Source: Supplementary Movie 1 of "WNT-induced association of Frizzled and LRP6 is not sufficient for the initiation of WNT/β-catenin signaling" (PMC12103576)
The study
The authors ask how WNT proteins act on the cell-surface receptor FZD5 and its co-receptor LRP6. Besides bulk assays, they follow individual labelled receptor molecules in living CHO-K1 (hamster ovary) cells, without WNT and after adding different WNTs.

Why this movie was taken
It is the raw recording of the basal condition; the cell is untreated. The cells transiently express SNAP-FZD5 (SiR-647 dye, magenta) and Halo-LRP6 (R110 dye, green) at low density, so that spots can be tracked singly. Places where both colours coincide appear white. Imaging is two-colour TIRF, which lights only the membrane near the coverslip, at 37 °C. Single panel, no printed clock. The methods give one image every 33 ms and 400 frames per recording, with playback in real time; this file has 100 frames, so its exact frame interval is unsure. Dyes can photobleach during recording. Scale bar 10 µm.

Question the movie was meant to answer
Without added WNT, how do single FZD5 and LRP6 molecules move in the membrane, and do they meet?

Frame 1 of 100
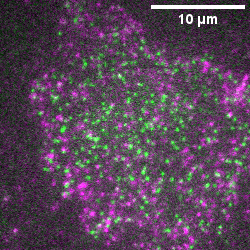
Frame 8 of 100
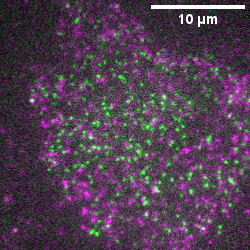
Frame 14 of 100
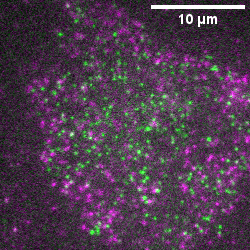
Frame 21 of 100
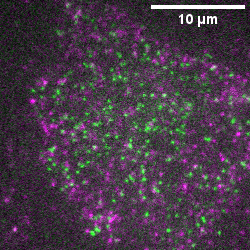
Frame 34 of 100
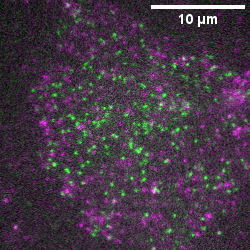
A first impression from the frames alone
A hazy FZD5 domain resists fading and stays poor in LRP6. Frames: FZD5 is enriched here from the start, changes from bright spots to an unresolved haze by about frame 34, gains signal over frames 34-47 and is still present at frame 100, while FZD5 spots elsewhere fade. LRP6 does not rise with it. Inference: rising signal cannot be bleaching alone, and an FZD5-selective increase argues against the whole membrane simply moving closer to the coverslip, although that test is weak where LRP6 is sparse. Possible causes are exocytic delivery, an intracellular FZD5 pool next to the membrane, rapid exchange within a domain, or a fold. A store of FZD5 kept apart from its co-receptor before WNT would be worth knowing.

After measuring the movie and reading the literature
Far-red haze is possibly label below the membrane
In one untreated cell, a steady far-red glow about 2 µm wide at the cell edge is real, but it does not clearly resist fading and LRP6 spots are not scarce in it, so it is more likely label inside the cell, which was not tested directly, than a Frizzled store kept apart from LRP6.

The tests that would settle the cause (impermeant dye, untransfected control, organelle marker, membrane dye) do not exist in these movies. What follows concerns one patch in one cell.

The untreated cell carries a nearly fixed, diffuse glow in the FZD5 channel at its right margin, about 3.8 µm2 at half height. It is 2.3 times the haze of the rest of the cell at the start and about 3.2 times at the end. Bright FZD5 spots overlie it early. As these decline, to none at a strict threshold and to one fifth at a looser one, the glow remains. The 'change from spots to haze' is therefore mostly loss of spots above a lasting haze.

The patch does not clearly resist fading: it keeps 69% of its haze against a disc median of 55%, and 11% of discs do as well or better. The rise around frames 34-47 is real, 12-15%. No disc matches it for haze in that window, but the window was chosen afterwards, and the largest rise over any window is ordinary. Against a wholly dull reading, the core of the patch recovers by 30%, to 7% above its first level. A shift of about 0.2 µm in the patch centre at that time suggests movement, but supply is not excluded.

LRP6 spots are not scarce: 0.67-0.81 per µm2, against 0.41-0.66 elsewhere. This rests on a few spots per frame. The LRP6 haze does not rise, as the first reader said, but falls slightly less than elsewhere.

By eye, blobs recur in 2 of 3 other FZD5 movies and not in the one β2AR movie. The automated score does not separate these groups, and in both similar blobs the LRP6 channel is raised as well. So neither FZD5 specificity nor colour purity is shown.

The preparation offers a plain cause, by inference. Cells were stained with 2 µM SNAP SiR-647 and imaged 3 h after transfection. Permeable BG-SiR labels intracellular SNAP-GPCR pools and stains untransfected cells, and Fzd6 resides largely in the ER of HeLa cells. I favour label inside the cell near the coverslip, at about 65%; a fold or overlapping cell is the main rival, at 20%.

Fig. 4A shows the patch and Fig. 4F similar haze; the passages I read do not mention it. It is a caution for intensity analysis there, not evidence for a separate FZD5 store.

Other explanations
Membrane fold, ruffle or overlap with a neighbouring cell at the image margin: about 20%. For: position at the cell edge, bright moving FZD5 spots there early, LRP6 spots and haze above the surrounding ring, and LRP6-channel rise in similar blobs of two other cells. Against: far-red haze 2.3-3.4 times the rest of the cell, LRP6 haze only 1.03-1.18 times. Needed test (membrane dye) unavailable. 
FZD5-rich plasma-membrane domain poor in LRP6: about 6%. For: FZD5-selective brightness. Against: LRP6 spots not scarce; FZD5 spots decline there as elsewhere. 
Exocytic delivery or exchange: about 5%. For: the rise, largest in the core. Against: no rise in FZD5 spot density; I did not run a dedicated fusion-event detector. 
Display, saturation or uneven bleaching alone: about 2%. Against: fixed, barely saturated, rises locally. The remaining 2% is unassigned.

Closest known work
Nearest, PMC8163392 (opened): permeable BG-SiR on N-terminal SNAP-GPCRs gives intracellular signal from un-trafficked receptor and non-specific accumulation, also in untransfected cells; impermeable SBG-SiR reduces this. Same: tag, probable dye, receptor class. Differs: mGluR2 and other receptors, no FZD5 patch in TIRF. Left as new: only that one such patch, of untested origin, is visible in a FZD5 single-molecule movie. 
PMC7335806 (opened): Fzd6 mainly in the ER of HeLa cells, and in the juxtanuclear Golgi area when TGN exit is blocked. Same: Frizzled in the secretory pathway. Differs: Fzd6, HeLa, no single-molecule imaging, no LRP6. 
PMC9346974 (abstract only): impermeable far-red dyes for this problem. 
PMC12103576 (source, opened): shows the patch in Fig. 4A; no comment in the passages read.

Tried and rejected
Bleaching resistance against 300 discs: not unusual. LRP6 scarcity by spots and haze: not supported. Co-movement of the channels: detrended patch correlation 0.39, within the disc range (-0.07 to 0.45), uninformative. Movie 2 registration: two fits disagreed, discarded. Automated haze score across movies: does not separate movies with and without a visible blob, and also scores off-cell or edge spots (2.01 off-cell in the main movie), so the repeat count is by eye. My first version said the rise never reaches the starting level; this holds for the whole patch but not for its core, and is corrected.

